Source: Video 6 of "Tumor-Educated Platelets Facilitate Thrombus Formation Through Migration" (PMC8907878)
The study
The authors isolate platelets and plasma from normal C57BL/6 mice and from mice carrying subcutaneous B16-F10 melanoma, film the platelets on glass coverslips in ibidi sticky slides, and compare their movement in buffer and in plasma.

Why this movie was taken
It is one of four plasma combinations (normal or tumor-mouse platelets, in normal or tumor-mouse plasma). Here platelets from tumor-bearing mice (TEP) are in plasma from wild-type mice (WTPL). It is a single greyscale panel with no fluorescent marker described; it looks like transmitted light, but the microscopy mode is not stated. Coloured lines are tracks drawn by the authors, a different colour for each tracked platelet. In the buffer assay the platelets were given ADP, U46619, calcium, casein and fibrinogen; whether all were added in plasma is not stated. The printed clock runs from 00:00:00 to 00:02:15 over 136 frames, apparently 1 s per frame if read as h:min:s; the real interval is not confirmed. No scale bar is visible.

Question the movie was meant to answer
How do platelets from tumor-bearing mice behave, and how far and how fast do they move, in plasma from normal mice?

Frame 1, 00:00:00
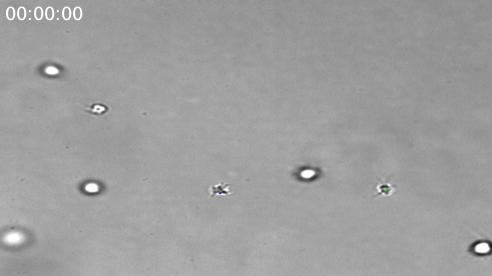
Platelets from melanoma-bearing mice are settling and adhering on glass in plasma from healthy mice, and at least three have already been activated. Platelets are anucleate fragments of megakaryocytes that carry a ready-made actin-myosin cytoskeleton. In general, agonists such as ADP and thromboxane (mimicked by U46619) raise platelet calcium and switch integrin αIIbβ3 into its fibrinogen-binding state; actin then pushes out filopodia and lamellipodia while myosin pulls on the adhesions. In other work, adherent platelets that break symmetry can crawl, provided the substrate holds them without locking them in place. Whether the full agonist mix was added here is not stated, but plasma itself supplies fibrinogen and other adhesive proteins.

The experiment asks whether tumor-conditioned platelets still move when the surrounding plasma is normal, separating a trait of the platelet from an effect of its medium.

Three small cells bear short spikes around an irregular body, consistent with filopodia; none shows a broad, one-sided lamellipodium. Two of them carry the beginnings of tracks. Spikes alone do not prove attachment: in other work, platelets on fibrinogen grow filopodia within seconds of nearing the surface while still drifting over it, and stick about a minute later (PMC7281675). The smooth, highly refractile bodies are much the same size, so most are probably rounded, unspread platelets above the glass; they look oval because the picture is stretched sideways about 1.5-fold. The cells are well separated, with no aggregate. A single frame cannot yet show migration.

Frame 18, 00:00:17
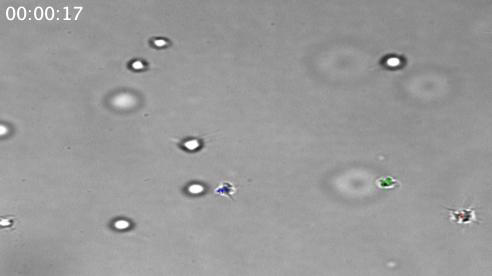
The two platelets tracked from the start are held at the glass but jostle on their attachments rather than crawl. The central one stays spiky and within about one body width. The one to its right shifts roughly half a body length early and then jitters, and within seconds it switches back and forth between a spiky form and a smooth, bright-rimmed ring with a dark centre, with fine processes still attached. So quick and reversible a change suits tilting or a change of height better than spreading. Neither forms a lasting front, consistent with a few integrin tethers that let the body rock.

Around them, most platelets are still afloat. They wander in different directions, reverse, and pass in and out of focus, as expected of Brownian motion in bodies this small rather than of common flow. One at the far right roamed several body lengths, then came into focus as a spiky cell and gained a track, so it has probably touched down, if only briefly.

The untracked spiky platelet left its place within the first second, so it was not firmly adherent. Several refractile bodies also show fine spikes, making them probably activated, suspended platelets rather than red cells. Passing neighbours form no clear lasting aggregate.

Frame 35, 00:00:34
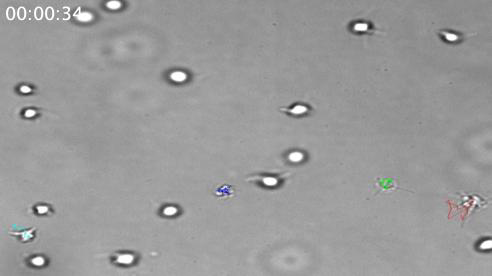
The tracked platelets now differ in how firmly the glass holds them, and none is clearly crawling. The central platelet stays in place while its spikes keep rearranging, as expected if actin-driven filopodia probe the surface around a few held adhesions. The one to its right also holds its place, again alternating between ring and spiky forms: a dark-centred ring for several seconds, then a spiky cell with a long, fine process beyond its body, probably a filopodium, which the body does not follow.

The far-right platelet zigzags over a body length or two, turns round and refractile, then shows its spikes again, so it probably lifted or tilted away and returned, and its track partly records loose, passive motion. At the left edge, a newly tracked spiky platelet holds nearly still, then shifts about one body length, probably slipping or re-anchoring.

Roughly twice as many untracked platelets now lie near focus, consistent with settling, though lateral arrival also contributes. Many are spiky yet still roam, so activation has not guaranteed adhesion.

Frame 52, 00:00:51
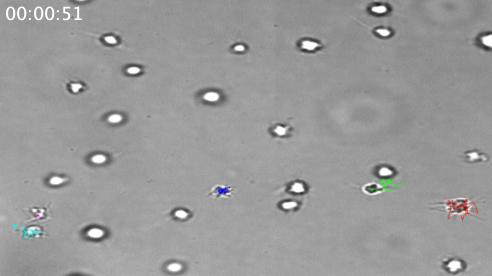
The glass has probably captured another platelet, while the attached ones mostly hold their ground rather than crawl. Beside the left-edge platelet, a refractile cell stays within about a body width, loses its dark halo, shows spikes and gains a track. Unlike the roaming cells, it has probably settled and formed its first integrin tethers.

The central platelet is the best anchored. A spiky suspended platelet drifts against it, overlaps it for several seconds, then leaves without pulling it away. Any αIIbβ3-fibrinogen bridge between them was absent or too weak to last.

The platelet to its right swings to either side of its earlier place, by about one body length at the end, and shows its dark-centred ring again. It has come and gone in that form since the first seconds, so this is probably another tilt or change of height rather than the start of spreading, and one step does not establish migration. The far-right platelet reappears spiky after a refractile phase, its own or a neighbour passing over it. Its track mostly refills the same area, indicating confined wobbling with little net travel.

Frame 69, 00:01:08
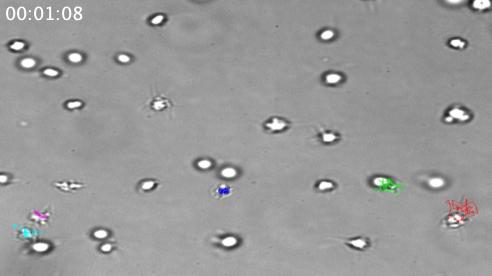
The tracked platelets stay tethered to the glass without becoming polarised crawlers, and their attachments differ in slack. The central platelet is still the tightest: spiky neighbours touch or overlap it more than once and leave within seconds, while its track stays a compact patch. The newly captured left-edge platelet also remains within about a body width, supporting real adhesion.

The platelet to the right of centre swings back across its earlier position by more than a body length. It keeps its dark-centred ring for several seconds, then appears spiky again, once more as tilting or rocking would allow. A refractile body now overlaps its track, so its present position is unclear.

The far-right platelet turns round, shifts one way, then apparently reverses to just outside its patch, probably a slipping or loosened tether.

In the last several seconds a lobed body about twice the span of a single platelet comes in at the right edge, above the far-right platelet. Its lobes stay together while it changes from low-contrast to bright, so it is probably a small suspended aggregate, perhaps bridged by fibrinogen on αIIbβ3. Other suspended platelets still roam singly, some with long radial filopodia, showing again that shape change does not ensure capture.

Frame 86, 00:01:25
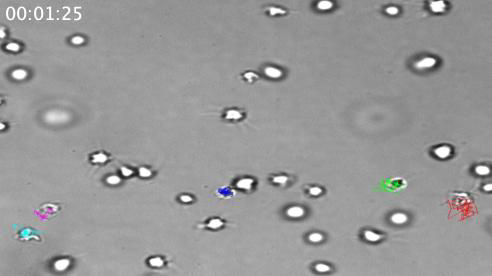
The tethered platelets keep exploring around fixed anchors, and none converts this into directed crawling. The central platelet pushes a pointed process to one side, lengthens along it, then is compact again within about ten seconds while its track barely grows. Actin protrusion followed by myosin retraction would fit, though a neighbour is pressed against that side at the end and may have overlapped it earlier.

The platelet to its right emerges from under the passing body still in its patch, then is a dark-centred ring for most of the next fifteen seconds, with one brief spiky interruption and at times a fine process still extended. The ring does not widen, so a steady tilt or height fits better than spreading. The newer left-edge platelet takes on a similar rim and shifts about one body width, with no sign yet of a lasting front.

The far-right platelet swings back through its patch to the opposite edge, so its tether probably held rather than slipped.

Above these two, the suspended aggregate stays joined throughout. It tumbles from an open cluster of several lobes to a row and back, and ends folded into one compact, refractile body, as lasting but flexible platelet-platelet bonds would allow. A spiky neighbour comes close to it and parts again within a second or two. No further platelet gains a track despite many suspended neighbours, suggesting that capture is infrequent.

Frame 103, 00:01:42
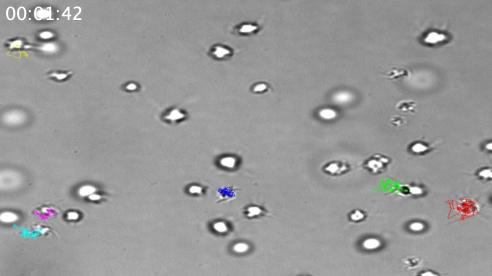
The glass has probably caught a sixth platelet, though loosely, while the older tracked cells still pivot around held sites instead of crawling. The newcomer, at the upper left, gains a track from about 00:01:27, swings more than a body length toward the edge and then returns, as a slack integrin tether would allow.

The central platelet twice leans to the same side and becomes compact again within seconds. One lean begins with no neighbour touching that side, so the movement is probably its own, either rocking on an anchor or brief actin protrusion and retraction. It ends with short radial spikes and no lasting front.

The suspended aggregate opens into about four or five lobes, drifts toward the platelet right of centre and lies against or over it for several seconds together with a refractile neighbour, then sits just above it at the end. The tethered platelet, spiky at first, ends dark-centred at the edge of its patch, perhaps nudged. The aggregate is not visibly captured by this contact, so even bodies that can bind each other do not readily bind the anchored cell. The lower-left platelet also shifts about a body length, while the far-right one stays within its patch. Several untracked, low-contrast spiky bodies now lie near focus, but lasting attachment is not yet evident.

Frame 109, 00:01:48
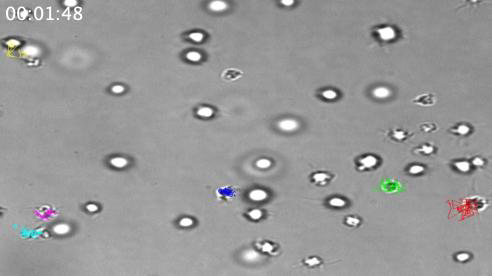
The tethered platelets swing and recover around held sites, and the glass gains no newly tracked cell. The platelet right of centre, last seen at the edge of its patch under crowding neighbours, is back inside it within about two seconds and shows a dark-centred, ring-like form. Its anchor therefore held: the earlier displacement was a reversible swing, or partly a misreading caused by the overlap. The aggregate beside it keeps tumbling between an open, low-contrast ring of lobes and a compact, refractile cluster, and moves off without taking the anchored cell along.

The far-right platelet moves the other way, shifting to the outer edge of its patch over the last few seconds and staying spiky. Earlier swings of this kind reversed, so it is probably pivoting on a slack tether, though partial detachment remains possible.

Refractile neighbours press against the central platelet without carrying it off. The sixth platelet reaches the field edge and returns, but overlapping cells make its identity less certain. About half a dozen low-contrast spiky bodies still lie near focus, mostly in other places than before. Single cells are hard to follow among them, but none has gained a track, which suggests brief visits to the glass rather than capture.

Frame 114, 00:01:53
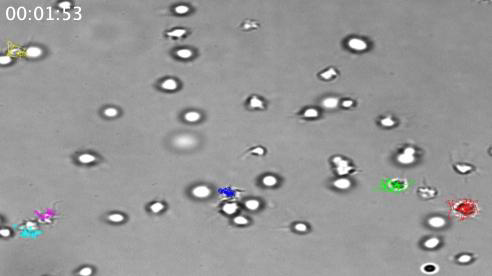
The tethers again prove slack but durable. The platelet right of centre swings about a body length outside its patch within a second, then returns over the next two or three. It is compact and dark-centred even while displaced, so spreading is an unlikely cause of that ring; rounding up or a change of height is likelier, especially as a smooth, untracked body now shows a similar dark centre. The far-right platelet regains its patch within a second and stays there, so partial detachment now looks unlikely. The central platelet holds still among passing neighbours.

Among the suspended cells, the aggregate, now to the upper left of the right-of-centre platelet, unfolds from a compact, refractile body into an elongated, low-contrast one and then brightens again as a single neighbour comes up beneath it. At least three lobes travel as one unit, probably platelets bound together, perhaps by fibrinogen bridging αIIbβ3. Another suspended platelet briefly shows fine processes several body lengths long, probably filopodia or membrane tethers. No further cell gains a track.

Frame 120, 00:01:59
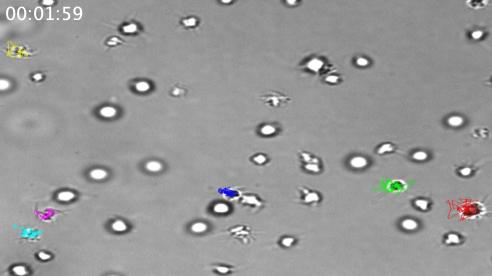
The anchored platelets stay confined, and the suspended aggregate keeps its members. The lobed body tumbles from compact to elongated and back, drifting a few body lengths while its lobes stay together; the refractile neighbour beside it at the start separates. A chance overlap would probably have dispersed long ago, so this is probably a true aggregate, bridged perhaps by fibrinogen on αIIbβ3. Near the upper centre, several platelets meet a large refractile one, but the contacts keep rearranging and cannot yet be called binding.

The platelet right of centre swings to the lower edge of its patch, becomes hard to see there, then returns dark-centred within about two seconds, again fitting a slack tether. The central platelet holds while a neighbour below briefly points a process toward it, perhaps a short-lived bridge, then moves away. The far-right platelet now sits toward the outer side of its patch, another small swing. The three left-edge platelets stay put, and no new track appears.

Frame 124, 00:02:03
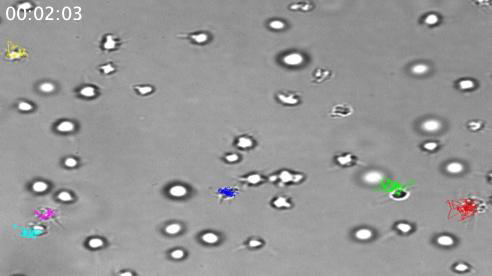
The glass still holds all six tracked platelets, and the suspended cells now separate brief contacts from lasting bonds. The small aggregate between the central platelet and the one to its right keeps its lobes while it turns from a compact cluster, in which about three can be made out, into a row. A spiky neighbour touches it and is free a second later. By contrast, the platelets around the large refractile cell at upper centre come away within about two seconds, and the pair then separates, so those contacts were not durable. Activated shape alone therefore does not secure adhesion; probably few αIIbβ3-fibrinogen bridges form per encounter.

The platelet right of centre stays dark-centred at the lower margin of its patch for about four seconds, longer than its recent swings, ending slightly farther out. It may have re-anchored or its tether may be extended; neither shows crawling. The far-right platelet moves back inward, though a low-contrast body at its outer side obscures its final position. The central platelet holds and shows radial spikes after a neighbour leaves. No new track appears.

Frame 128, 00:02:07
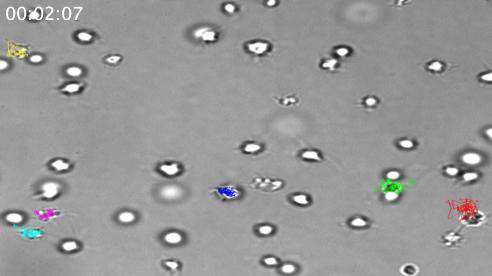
The aggregate has probably sunk close to the glass without being caught. Over about three seconds it loses its bright, haloed look, and three or four lobes become distinct as it opens from a compact cluster into a row, still drifting toward the central platelet. The lobes stay joined throughout, which again favours lasting platelet-platelet bonds.

The platelet right of centre swings back inside its patch by the end, between two refractile neighbours. Its tether was therefore extended, and the re-anchoring I raised last time now looks unlikely. The far-right platelet returns to mid-patch, then appears to swing to the lower outer side as a dark-centred ring. A fine process seems to join it to a spiky untracked cell, perhaps a filopodial bridge, but this is seen only at the end.

The upper of the two lower-left platelets keeps fine processes on one side, pivoting from oblique to nearly level. The body does not follow, so these look like filopodia rather than a crawling front. No new track appears.

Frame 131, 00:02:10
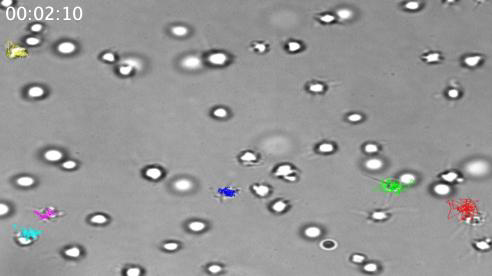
The small aggregate, still suspended, has probably risen off the glass, so sinking close to it did not secure capture. Its lobes are distinct as it passes beside the central platelet; over the next two seconds it folds into a compact, refractile cluster a few body lengths away. At least two lobes remain joined, but two neighbours crowd the path and could have exchanged places with a member. The central platelet is not drawn along. It keeps a thin process on its lower side, nearly always visible there since about 00:02:00, while its body turns compact with short radial spikes; a process that stays in one place this long is probably an anchored filopodium or tether rather than a brief probe.

The far-right platelet stays at the lower outer side of its patch, changing from a dark-centred ring to a low-contrast spiky body in about a second. So fast a switch fits tilting or a height change better than spreading. The possible bridge to its neighbour is no longer visible, so any such link was short-lived.

The platelet right of centre remains in its patch with long, fine processes, and a refractile body below it leaves without displacing it. No new track appears.

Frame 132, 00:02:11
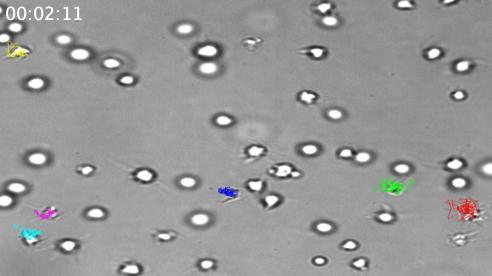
The small aggregate holds together for another second: beside the central platelet it opens from a compact cluster into a short row of about three lobes with hardly any drift, so an exchange of members with its crowding neighbours now looks less likely.

A suspended platelet left of centre suddenly shows a straight process several body lengths long. If the clock is in seconds, actin would hardly build that so fast, so an existing filopodium or membrane tether has probably rotated into focus. Similarly, a small smooth body apparently swaps its dark centre for a bright one, supporting height rather than spreading as the cause of such rings.

Near the far-right platelet, an untracked cell turns from refractile to low-contrast with radial spikes, probably nearing the glass, but one second cannot show attachment. The far-right platelet keeps its outer position, the other tracked cells stay at or beside their patches, and no track is added.

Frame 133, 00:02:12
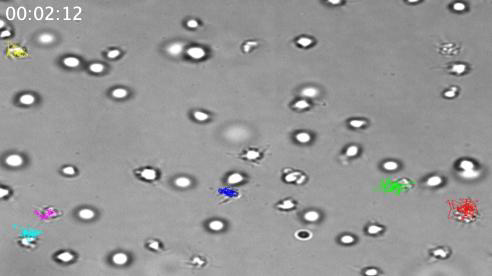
The suspended platelets keep tumbling and changing height while the glass holds the same six. Left of centre, the long process seen a second ago is gone, leaving a spiky body almost in place. Because it appeared and vanished within about a second each way, rotation through focus fits better than actin growth and collapse, though detachment of a tether remains possible.

The small aggregate folds from a row into a compact cluster with lobes still joined, again supporting lasting bonds. Near the far-right platelet, the low-contrast spiky cell has apparently drifted a body length or two and become brighter, so its approach to the glass did not end in capture. A small smooth body again shows a dark centre, probably the same one reversing, as height changes would allow.

The far-right platelet swings back to the lower margin of its patch, while the one right of centre swings to its outer edge. The central platelet stays put beneath a passing neighbour.

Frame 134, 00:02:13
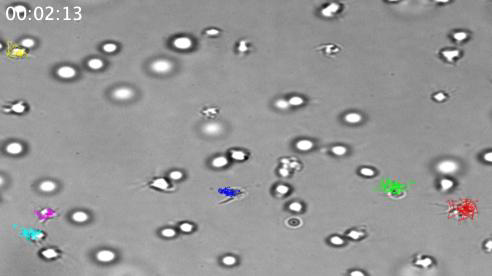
The six tracked platelets pivot again on slack tethers, and the aggregate stays joined as it tumbles. It opens from a compact cluster into a looser one of about four lobes, one hanging to the side, with little drift. Platelet-platelet bonds, probably αIIbβ3-fibrinogen bridges, therefore seem flexible as well as lasting.

The platelet right of centre swings from its outer edge to the lower margin, again as a ring, and the far-right one crosses from its lower margin to the inner side. The lower-left platelet swings back beside its patch. The central platelet, now clear of the neighbour above it, shows fine processes to its side and below while its body stays put: probing without crawling.

Left of the upper centre, a refractile suspended cell apparently becomes low-contrast and spiky, while one at the upper right seems to do the reverse, though identities are uncertain. Opposite switches within a second suit tumbling or height changes better than activation. No track is added.

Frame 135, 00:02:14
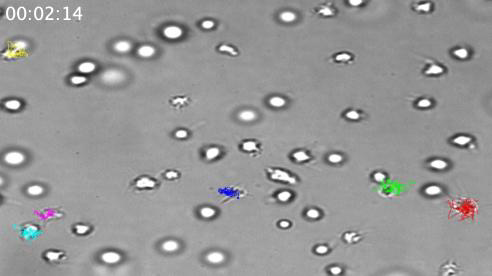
The six anchored platelets swing once more within their patches, and nearly at the end of the clip none has become a directed crawler. The platelet right of centre moves from the lower margin to the inner lower side and changes from a ring to a spiky body. The ring again disappears within a second, as tilting or a height change would allow. The far-right platelet returns toward mid-patch with spikes all round, and the lower-left one swings back over its track. The central platelet keeps its lower process, now fainter, while its body stays put, so this process is a steady feature and probably one of its anchors.

The aggregate draws its loose side lobe into a compact, brighter row, still joined, which supports flexible platelet-platelet bonds.

Suspended neighbours scatter in different directions, so Brownian motion still dominates. Over the last third of the clip, however, the suspended crowd has also crept toward the left-edge platelets by a fraction of a body width per frame, a weak common drift that the anchored cells do not follow. Overall, healthy-mouse plasma allows activation and occasional capture here, but this movie alone cannot separate a platelet trait from a plasma effect.

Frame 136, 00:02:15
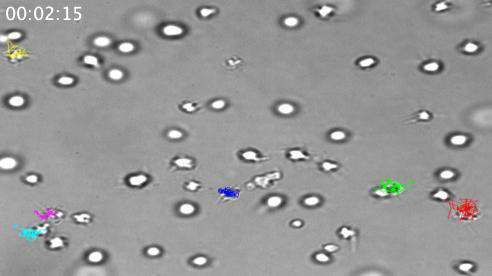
The tethered platelets end the clip as they have spent it, swinging around held sites. The sixth platelet, at the upper left, moves from the outer edge of its patch back inside as a refractile neighbour leaves, supporting real attachment. The lower-left one swings out beside its patch, and the central platelet retracts or tilts away its side process without moving, while a shorter process remains below it. A bright body at the lower inner side of the right-of-centre patch could be that platelet or a passing neighbour.

The aggregate stays joined but turns low-contrast and drifts about a body length toward the central platelet, probably sinking toward the glass again. Toward the upper left, two touching refractile platelets apparently separate, so that contact formed no lasting bond.

Overall, these tumor-mouse platelets in healthy plasma become activated and sometimes tether, but their net travel is small. Track length therefore mostly measures jostling, and its summed speed should not be read as crawling. Whether tumor plasma changes this needs the companion movies.

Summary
Platelets from melanoma-bearing mice, in healthy-mouse plasma, reach the glass, and a few become tethered. From 00:00:00 some already bear spikes, consistent with activation and actin-built filopodia. Adhesion probably uses activated integrin αIIbβ3 on adsorbed plasma proteins such as fibrinogen, though no molecule is labelled. From about eight bodies at the start, the field rises to roughly 45 by 00:02:15, as settling and lateral arrival would produce. Most stay afloat and diffuse, with a weak common drift late in the clip. Many of them are spiky, so activation does not ensure capture.

Two platelets are tracked from the start. Others gain tracks at the far right by 00:00:17, at the left edge by 00:00:34 and 00:00:51, and at the upper left at about 00:01:27. Each stays within a small patch, swinging and returning as passing neighbours touch and leave. The central platelet is held most tightly and the far-right and right-of-centre ones most loosely. Filopodia appear, but no lasting lamellipodial front forms. From about 00:01:05 a small suspended aggregate tumbles from the right edge toward the centre with its lobes joined.

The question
Partly answered. The tracked tumor-mouse platelets jostle around held sites rather than crawl: net displacement is about a body length or less, and whole tracks span only about one to two body lengths, although loose ones can swing a body length between frames. The frames at 00:01:08, 00:01:59 and 00:02:15 show this best, because the tracks thicken into patches instead of extending. Summed path length therefore overstates migration.

Speed cannot be given without a scale bar and a confirmed interval. In other work, crawling platelets covered at most 80 µm in 120 min (PMC8616354), under one platelet width in 2¼ min, so a clip this short could miss crawling. However, suspended platelets step most of a body diameter per frame, about three times what I estimate for thermal motion in 1 s. Frames may therefore be several seconds apart, and rates per second here are provisional.

The companion films suggest that the medium matters: normal and tumor platelets in either plasma mostly fill similar small patches, whereas tumor-mouse platelets in buffer spread and several crawl a few body lengths. With one film and a few selected cells per condition, this is only a lead.

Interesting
1. Spiky platelets often come near the glass and leave: between 00:01:37 and 00:01:54, three to seven low-contrast spiky bodies lie near focus in each frame, yet none gains a track. In other work, platelets on fibrinogen grow filopodia while still drifting, about a minute before they stick (PMC7281675). Plasma proteins may also passivate the glass, or αIIbβ3 may be only weakly activated. The observation is fairly sure, the cause uncertain. Test: stain with JON/A for active integrin and compare fibrinogen-coated with albumin-coated glass.

2. Several suspended platelets, about three to five, apparently stay bound while folding and unfolding for over a minute of clock time (00:01:05 to 00:02:15), even after lying against a tethered platelet, although single encounters rarely last. Flexible fibrinogen bridges could explain this. I am fairly sure it is one aggregate, though crowding could hide exchanges. Test: label individual platelets in different colours and add an αIIbβ3 blocker.

3. Tethered platelets differ in slack, and the right-of-centre one switches between a spiky form and a dark-centred ring from the first seconds to the last. Probably few anchors or extensible membrane tethers let the body tilt or change height, with thermal motion driving the swings; the central platelet instead keeps one thin process in place from about 00:02:00. I am moderately sure. Test: film contacts by interference reflection microscopy, with and without actin or myosin inhibitors; swings that persist would be passive.

